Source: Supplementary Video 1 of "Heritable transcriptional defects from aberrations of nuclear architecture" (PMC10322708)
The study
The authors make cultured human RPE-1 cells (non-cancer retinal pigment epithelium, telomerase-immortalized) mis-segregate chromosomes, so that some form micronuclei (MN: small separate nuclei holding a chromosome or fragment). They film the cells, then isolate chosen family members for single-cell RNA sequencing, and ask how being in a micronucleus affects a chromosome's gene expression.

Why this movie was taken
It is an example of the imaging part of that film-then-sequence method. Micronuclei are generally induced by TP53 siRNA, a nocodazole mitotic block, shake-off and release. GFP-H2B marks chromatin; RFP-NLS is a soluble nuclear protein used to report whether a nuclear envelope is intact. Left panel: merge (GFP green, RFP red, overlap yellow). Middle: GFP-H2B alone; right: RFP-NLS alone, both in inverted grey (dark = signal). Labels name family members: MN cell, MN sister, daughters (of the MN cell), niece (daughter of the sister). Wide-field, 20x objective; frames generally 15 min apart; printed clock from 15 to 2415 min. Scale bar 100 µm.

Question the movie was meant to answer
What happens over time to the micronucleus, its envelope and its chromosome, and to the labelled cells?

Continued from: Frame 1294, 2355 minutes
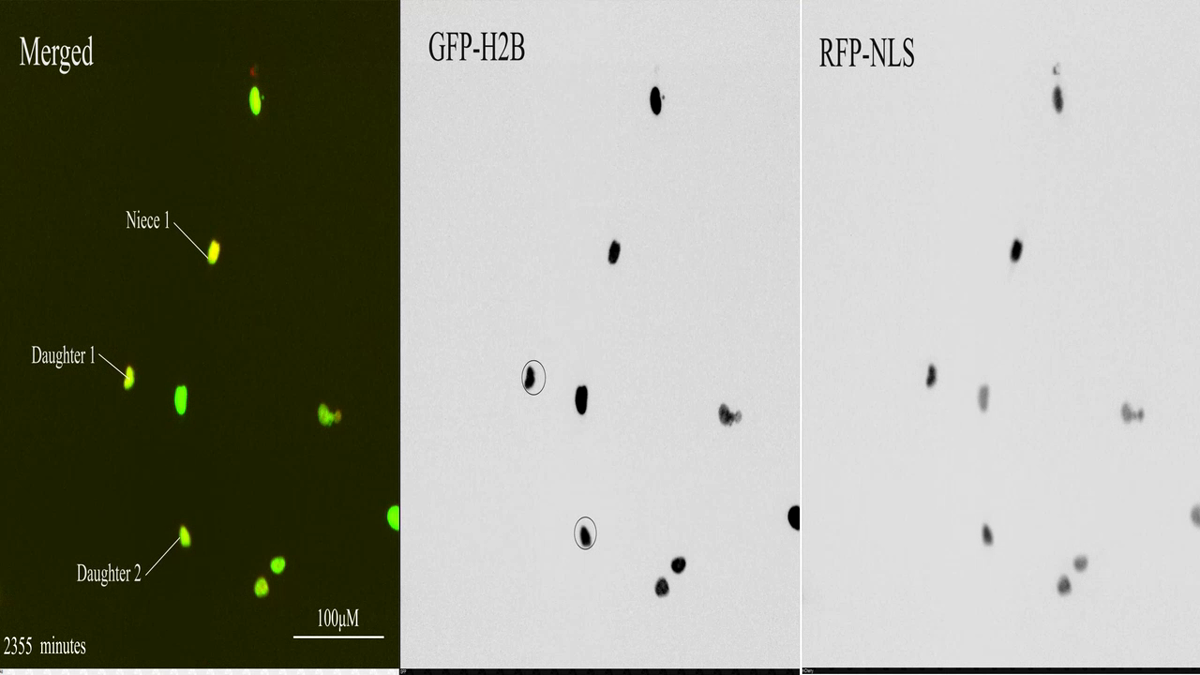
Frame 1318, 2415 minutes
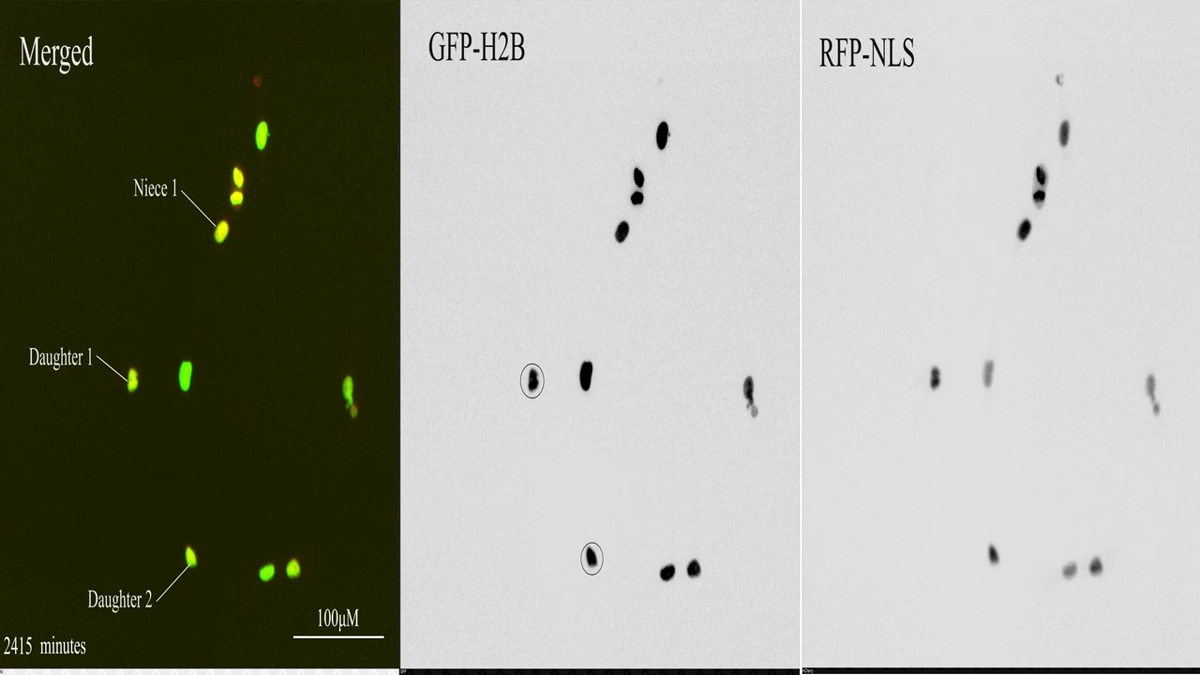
About five hours after their division, the MN cell's daughters remain early-interphase cells with RFP-NLS held over their H2B, so their main envelopes still look intact. Their gap grows from about 120 to 130 µm, mostly because daughter 2 crawls. Daughter 1's nucleus is now clearly two-lobed, with RFP-NLS filling both lobes. No H2B speck separates from either nucleus, still consistent with reincorporation. Whether the chromosome's expression recovers must come from sequencing.

Niece 1 crawls about 15 µm with its nucleus still single, so the two compact nuclei appearing beside it at the end are not its daughters. They lie about 13 µm apart with paler RFP-NLS around them, resembling a late-mitotic pair beginning import. Their arrival within one interval is too fast for crawling, so a loosely attached dividing cell probably drifted in.

The H2B-rich cell approaching niece 1 carries its H2B speck along, supporting a micronucleus, but leaves behind the RFP-NLS body I described as trailing it, favouring shed material or debris.

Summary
After mitosis, each chromosome mass is wrapped in an envelope that imports RFP-NLS; a straggling chromosome can be wrapped separately, often in a fragile envelope. At 15 minutes, the MN cell and sister are newly divided, with importing main nuclei and an H2B speck between them. By 60-75 minutes the speck sits on the MN cell's nucleus, and the cells are about 95 µm apart by 195 minutes. The micronucleus shifts between the nuclear tip and flank, sometimes hidden. From about 285 minutes, whenever it stands clear, it carries a weak RFP-NLS spot. The authors mark rupture from 1440 minutes; the spot is still measurable at 1485, about half at 1500-1515, and absent when the speck next stands clear at about 1890. The main nucleus keeps its RFP-NLS until mitosis.

The sister divides around 1665 minutes into two nieces. The MN cell's envelope opens by 2070 minutes, its chromatin is in two masses by 2100, and both daughters import RFP-NLS by 2160. No separate speck is resolved in either through 2415 minutes, so the chromosome probably entered a daughter nucleus.

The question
The movie answers this partly. The micronucleus lasts about a day and a half outside the main nucleus. It retains some RFP-NLS for about 24 hours, then loses it late in interphase (1440-1515 minutes) and shows no recovery by 2040. The signal is weak, so the exact moment of rupture is uncertain by perhaps an hour. Its chromosome probably rejoins a main nucleus at mitosis (2070-2160 minutes), but it carries no specific label, so neither reincorporation nor the authors' assignment to daughter 1 is proved. The labelled family is clearer: both cells divide, and both daughters and niece 1 remain at 2415 minutes; niece 2 probably leaves by about 2295. Gene expression cannot be seen here.

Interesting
First, the MN cell divides about 7 hours after its sister. DNA damage, chromosome imbalance or ordinary variation could explain this. The delay is certain, its cause unknown; comparing many sister pairs with and without micronuclei, using a cell-cycle reporter and damage markers, would test it.

Second, the micronucleus holds weak RFP-NLS for most of interphase before losing it. In other work, the trapped chromosome's length and gene density affect when rupture occurs, sometimes delaying it until late in the cell cycle [PMC8605325]. I am fairly sure of the late loss; higher magnification, lamin labelling and identification of the chromosome would test the cause. The micronucleus also travels around the nucleus, and part of that apparent movement is the nucleus turning.

Third, a neighbour's RFP-NLS-rich, H2B-poor lobe changes position around its nucleus, and after the probable division near 1260 minutes stays with one daughter. This could be an unevenly inherited aggregate of reporter protein, which could confuse rupture scoring. I am moderately sure; attached debris remains possible. Membrane and lamin staining, photobleaching and an untagged-NLS control would test it.

